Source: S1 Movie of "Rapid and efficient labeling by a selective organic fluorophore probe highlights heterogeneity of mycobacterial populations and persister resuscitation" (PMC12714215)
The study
The authors test a far-red lipophilic dye, Vybrant DiD, as a label for live mycobacteria, and use dye dilution, flow cytometry and microscopy to study growth and slow- or non-growing cells in Mycobacterium smegmatis populations.

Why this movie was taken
It belongs to the part on cells returned to growth conditions after oxygen depletion. M. smegmatis was kept in sealed, slowly stirred bottles in which oxygen runs down (Wayne model), then placed on agarose pads made with fresh 7H9 medium plus ADC enrichment and filmed at 37 °C with a 100x objective. Two panels side by side: left, cells from 3 days of hypoxia; right, cells from 7 days of hypoxia. The images are greyscale and look like transmitted light, with no fluorescence colour shown; the paper does not state the contrast mode or whether these cells carry the dye. One frame every 15 min for 30 h; the elapsed time is printed below the panels. Scale bar 15 µm in each panel.

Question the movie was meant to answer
What do individual cells do over time on fresh medium after hypoxia, and how do cells within a panel and the two hypoxia durations compare?

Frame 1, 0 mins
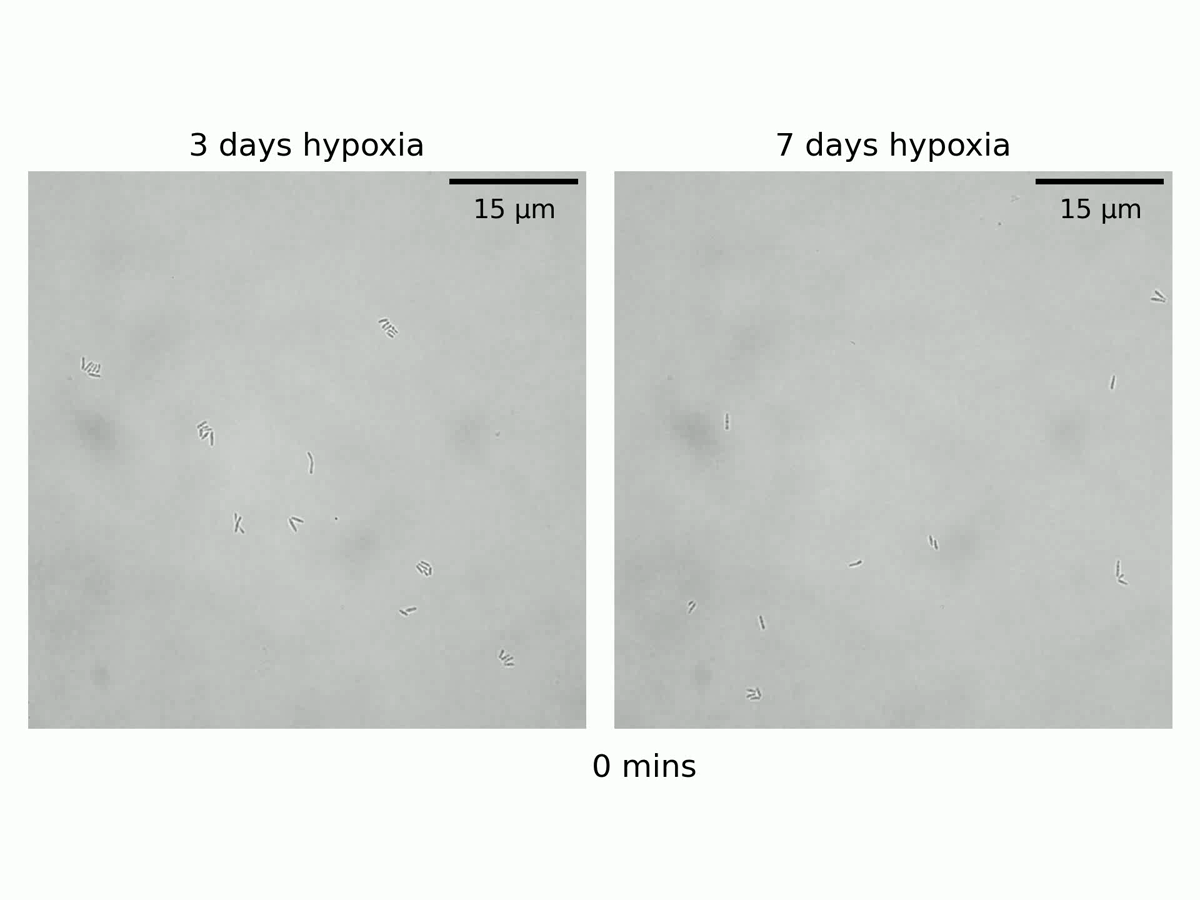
Each rod here is a *Mycobacterium smegmatis* cell, an obligate aerobe wrapped in peptidoglycan, arabinogalactan and mycolic acids. Growing mycobacteria are known to add wall at their poles, favouring the old pole, and to divide across the middle; sisters often snap apart yet stay joined at an angle, and their unequal growth makes even a clone heterogeneous. As oxygen runs down in the Wayne model, respiration loses its electron acceptor, the DosR regulon is induced and replication stops, while cells keep enough ATP and proton-motive force to survive. Fresh medium and air should let them respire again, rebuild ATP and ribosomes, then elongate and divide. The movie tests how long that lag lasts, how much it varies between neighbours, and whether seven days of hypoxia lengthens it or leaves more cells unable to restart.

At time zero no outgrowth is evident. Short rods, roughly 2 µm long, lie in sparse groups of about two to five after 3 days and mostly as singles or small groups after 7 days. Their shortness fits division without regrowth during oxygen loss, though no pre-hypoxia cells are shown. V-shaped pairs are probably sisters from earlier divisions. Shape alone cannot separate dormant, injured and dead cells; growth must do that.

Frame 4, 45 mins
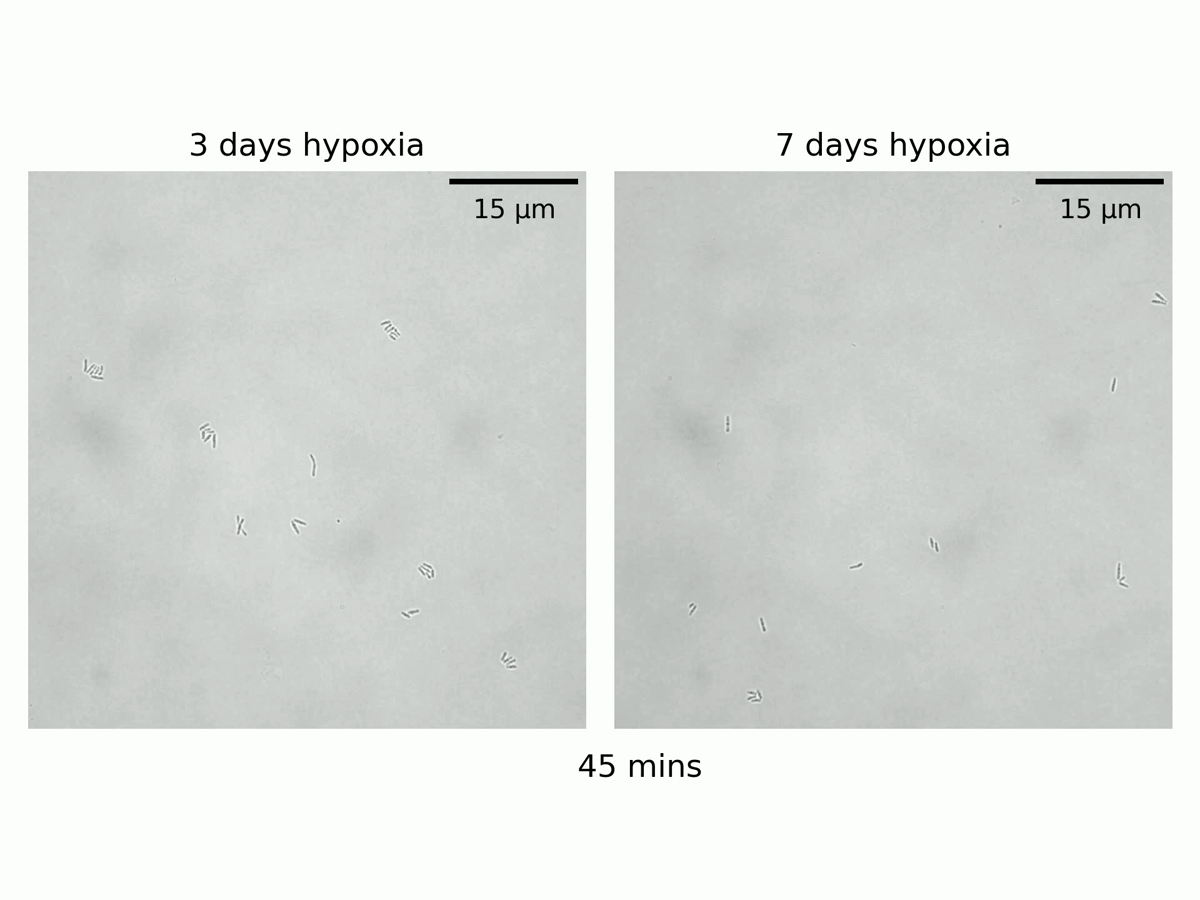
Cells from both hypoxia durations are still in lag: over 45 minutes no rod clearly lengthens, divides or changes its angle to its neighbours, and no group gains a member. Each group keeps its arrangement while the whole 3-day field shifts together, so this is stage drift rather than cells pushing one another apart.

A rod doubling about every three hours, typical of *M. smegmatis* in rich medium, would add only about 0.4 µm to a 2 µm body in this time, close to what can be resolved here. Slow early elongation could therefore be missed, but rapid outgrowth is ruled out. Oxygen should already have reached cells on the pad, so the delay probably reflects internal repair: restoring respiratory flux, rebuilding ribosomes and restarting wall synthesis at the poles. None of that is visible without a reporter. Cells that will recover and cells that are already dead still look alike, and the two durations cannot yet be told apart.

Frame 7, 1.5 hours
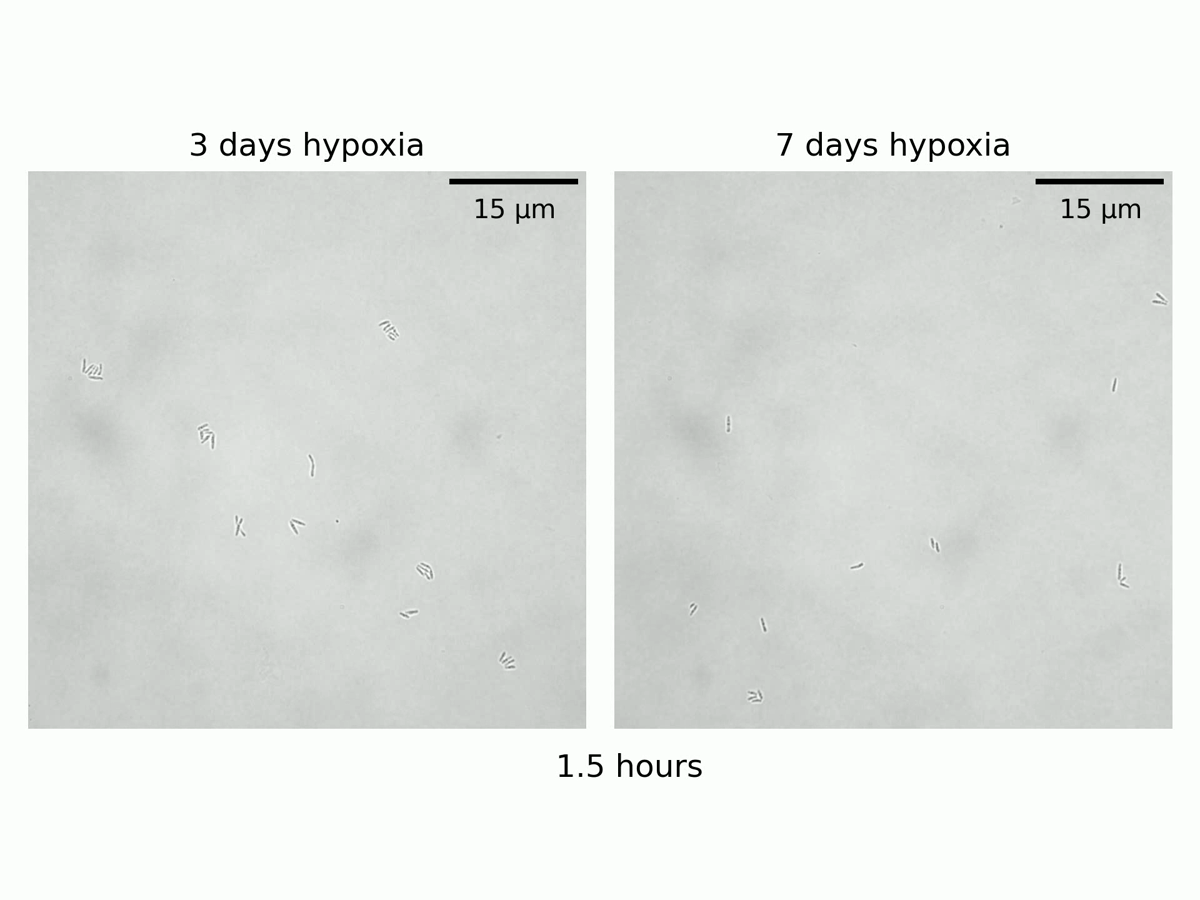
Most cells of both populations are still in lag, but two compact 3-day groups are probably beginning to grow. Between 45 minutes and 1.5 hours the small fan-shaped group lengthens from about 2.1 to 2.4 µm, and the group nearest the left edge covers about 15% more area than at the start. The 7-day groups, filmed the same way, keep their spans within about 3%. Sliding could explain part of the fan's gain, so this is a possible restart rather than a proven one. The other 3-day pairs add less than 0.15 µm. A 2 µm rod growing from time zero with a three-hour doubling time would have gained about 0.8 µm by now, so no cell has been growing at full rate from the start.

Several 7-day rods, including an isolated one, have a beaded interior that stays the same throughout. The dense spots are probably storage inclusions, such as polyphosphate or lipid, or condensed cytoplasm or chromosomes; unfinished septa are another possibility, since starved *M. smegmatis* forms septated, multi-nucleoid resting cells (PMC4909757). Transmitted light cannot decide. A still rod may yet be recovering or be dead.

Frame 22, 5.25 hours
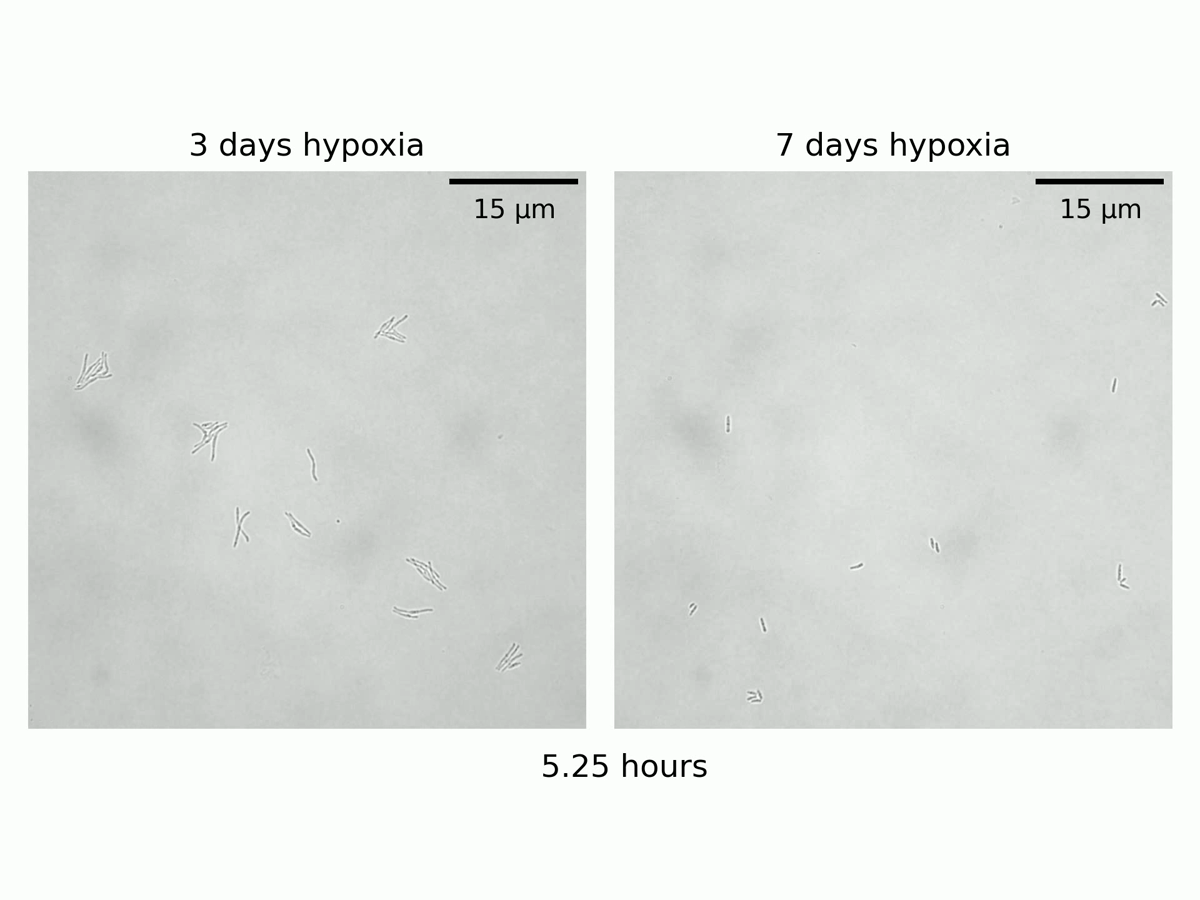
The 3-day cells have left lag and are elongating, while the 7-day cells remain arrested. Growth is clear in the compact fan-shaped group and the group near the left edge by about 1.75-2 hours. Most others follow between 2.25 and 3.5 hours, and the slowest by about 3.75, so recovery is staggered. By 5.25 hours the pairs that began at 1.8-2.7 µm span about 4.1-4.7 µm, close to a normal doubling pace once growth begins. The central end-to-end pair gains less, from 2.6 to 3.9 µm, but it is growing; a dark rod in the lowest group, short until about 4.5 hours, now lengthens too. No 3-day rod that can be followed stays behind.

Rods slide past one another and splay outward, as expected of cells inserting wall at their poles, though the growing pole cannot be identified. In one crowded group a rod bends sharply near 4.75 hours and stays bent, either an early V-snap or buckling against its neighbours; no septum is resolved.

After 7 days, one group at the field edge has changed its angles, perhaps an early restart, but its length and area scarcely change. Longer hypoxia probably leaves deeper damage or dormancy, costing more repair time, but death remains possible.

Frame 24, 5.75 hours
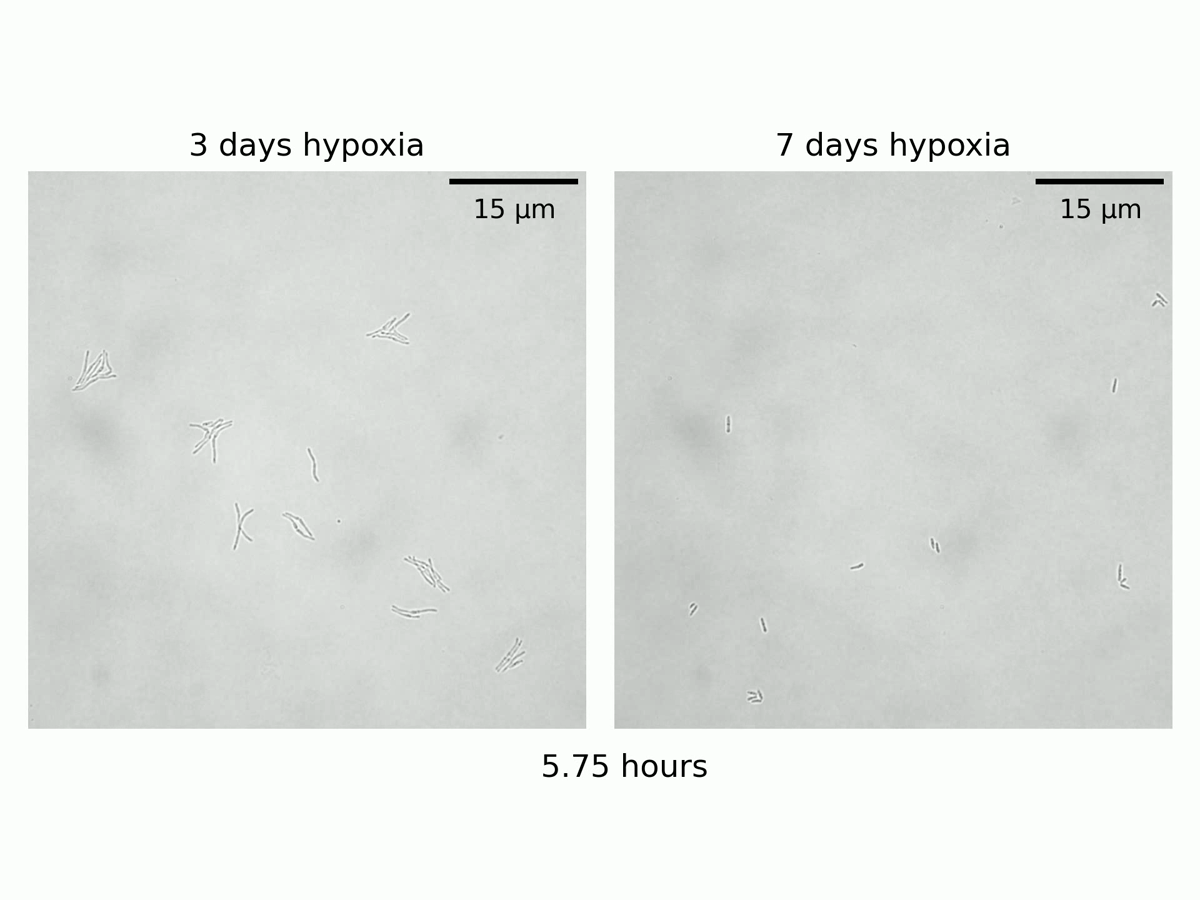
The 3-day cells are now in sustained outgrowth. Most groups lengthen steadily through both 15-minute steps: the K-shaped pair goes from about 4.7 to 5.5 µm along its long side, and the low, nearly parallel pair from 4.7 to 5.3. That corresponds to a doubling time of roughly 2-3 hours, although group spans include sliding as well as growth. Respiration and wall synthesis have probably recovered to near-normal rates, so the delay lay mainly in restarting. The uppermost group spreads faster than elongation alone predicts, because its rods slide and splay as they extend. The central end-to-end pair also lengthens, but by only about 7%, so neighbours on the same medium differ in rate.

In the group near the left edge, the rightmost rod has become sharply kinked since about 5.25 hours and holds the kink. It may have V-snapped, or may be buckling between its crowded neighbours; no septum is resolved.

The 7-day cells do not visibly lengthen. The edge group suspected of an early restart shows no further clear change, which weakens that reading. Half an hour is too short to separate prolonged lag from death.

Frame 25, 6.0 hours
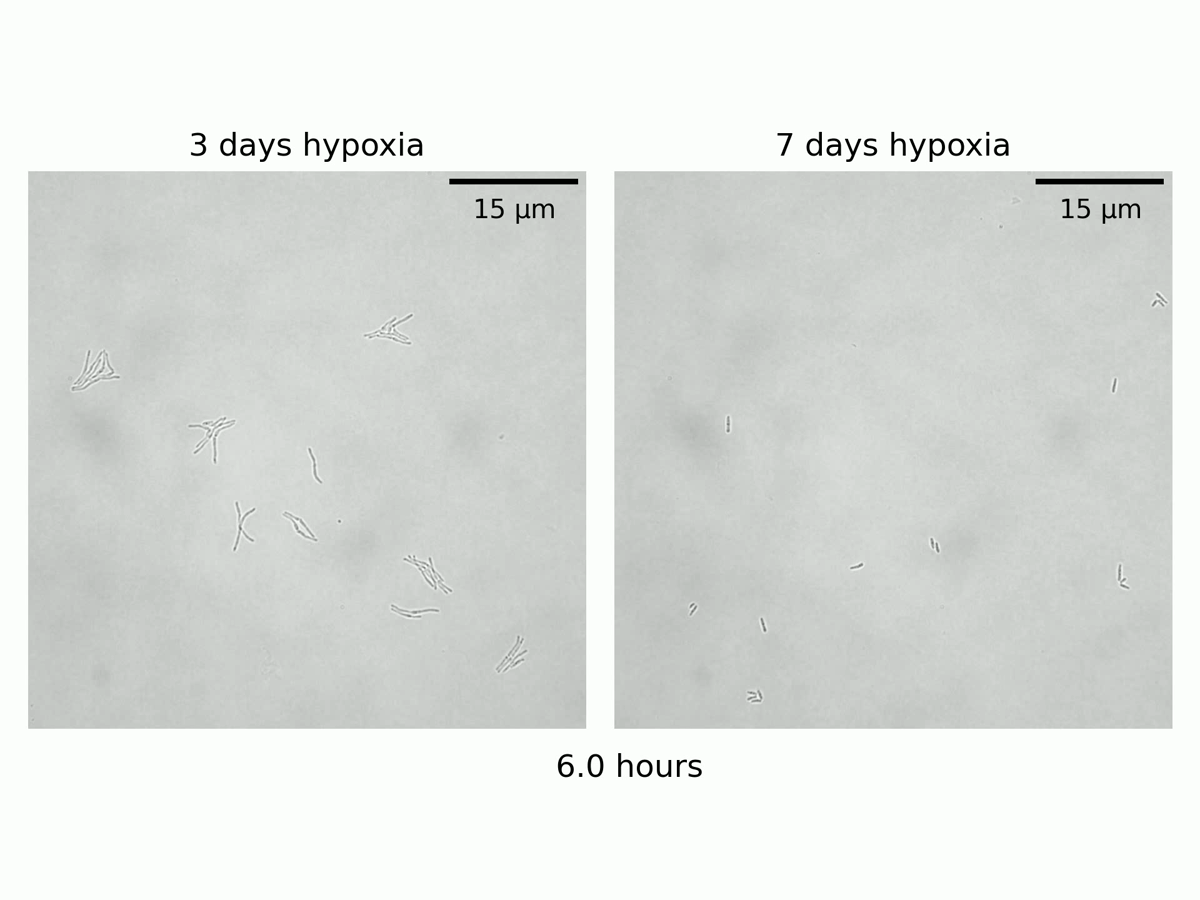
The 3-day cells continue outgrowth at about the same pace, adding roughly 0.2-0.35 µm to most pair spans in 15 minutes. The K-shaped pair reaches about 5.8 µm and the low, nearly parallel pair about 5.7 µm, gains of roughly 4-7%. A three-hour doubling time predicts about 6%, so wall synthesis is probably limited by normal growth capacity rather than by recovery. The uppermost group again widens faster, as its rods slide and splay while extending.

The central end-to-end pair lengthens from about 4.2 to 4.5 µm, continuing the steady gain it has shown since about 3 hours. It began within the range of its neighbours, so its shorter span reflects a lower early rate more than a late start. The rods of the lens-shaped pair remain close at their ends but bowed apart, perhaps because adhesion there resists elongation.

No new separation is resolved. The 7-day cells stay unchanged, so the gap between the two populations keeps growing.

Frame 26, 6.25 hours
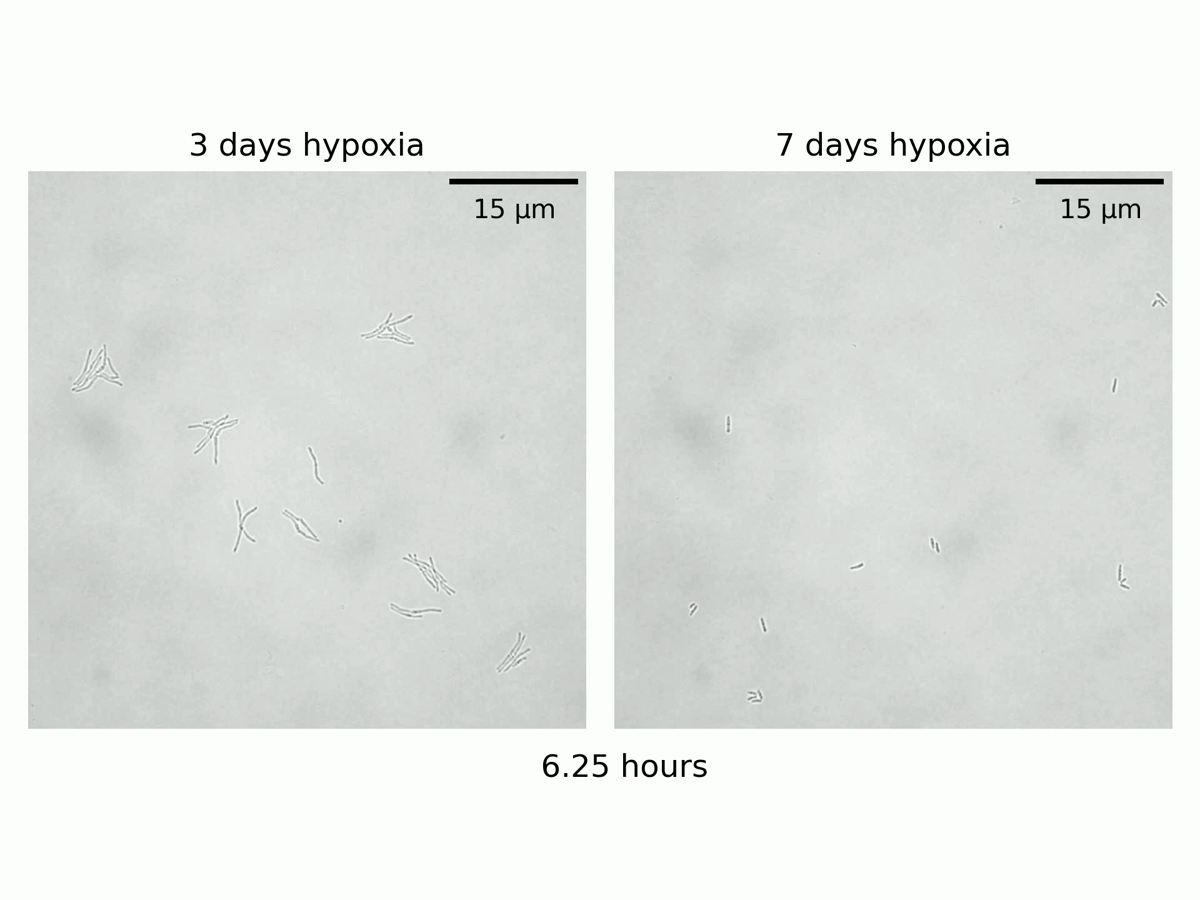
The 3-day cells keep elongating without an obvious pause. The K-shaped pair now spans about 6.1 µm, up from 5.8, and the outermost tips of the uppermost group and the large fan-shaped group move further apart. Rods in the fan are splaying as well as lengthening, probably because growing tips push on neighbours still held at their other ends. The central end-to-end pair extends by about 0.25 µm, in line with its gain in the step before, so it is growing steadily. No new cell separation is resolved.

The 7-day cells show no clear growth. The isolated beaded rod remains about 2 µm long with its dense spots in the same places, and the small clusters keep their angles. A normally growing rod this short would add only about 0.1 µm in 15 minutes, so the stronger evidence is the lack of growth in these rods over more than six hours. Whether they are still repairing, dormant or dead remains open.

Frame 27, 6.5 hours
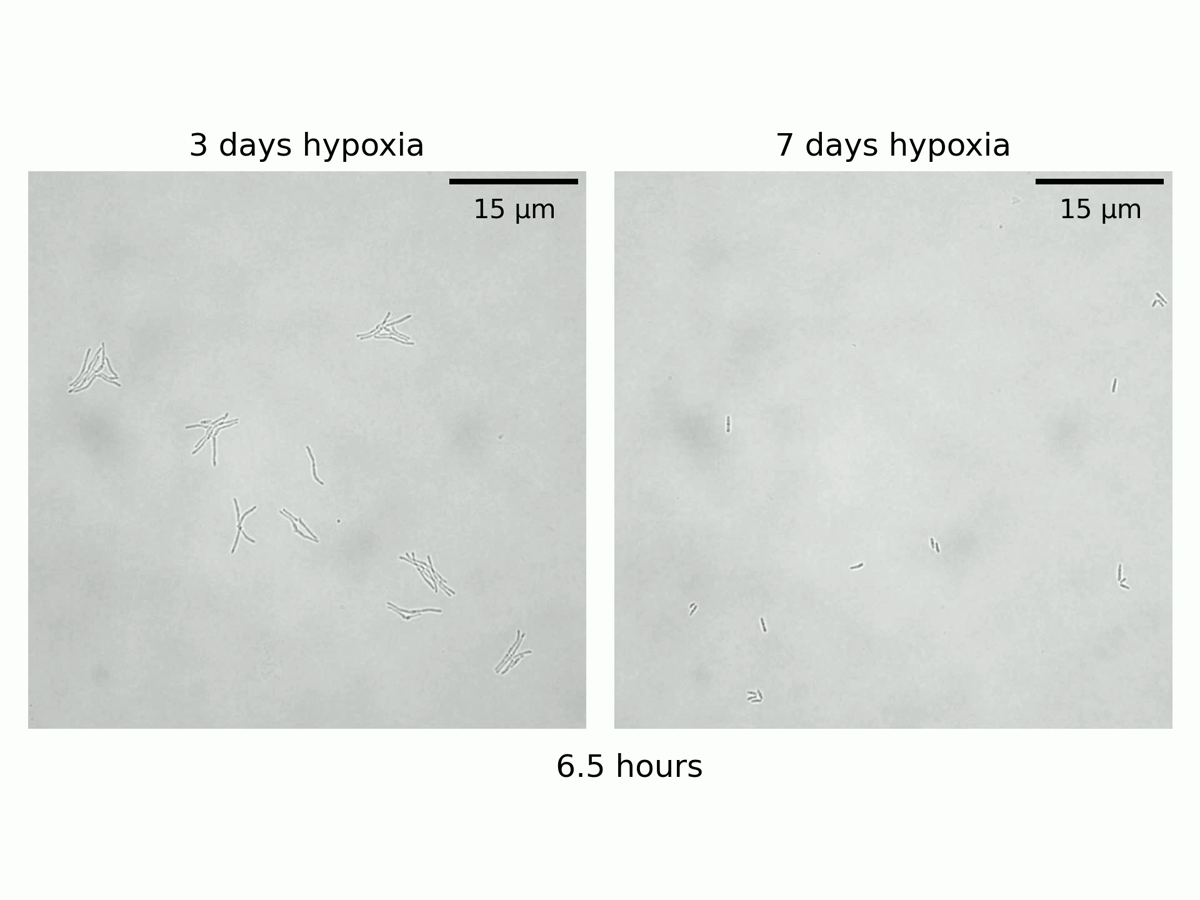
The 3-day cells keep elongating, and some are probably now dividing. In the low, nearly parallel pair, the shorter rod was a smooth curve at 6.25 hours and now has a sharp bend partway along. In the lowest group, the outer right rod also changes direction abruptly. Steady polar growth bends rods gradually, whereas a kink within one 15-minute step fits V-snapping: in mycobacteria the outer wall is known to break on one side of a finished septum, leaving sisters hinged. Neither septum is resolved, and neighbours pushing on a rod could also buckle it, so the bends need to persist as hinges to confirm this.

The K-shaped pair gains about 7%, to roughly 6.6 µm. The central end-to-end pair adds another 5%, reaching about 5 µm.

The 7-day cells remain unchanged, with no lengthening or new angles, so probably none has yet reached this stage.

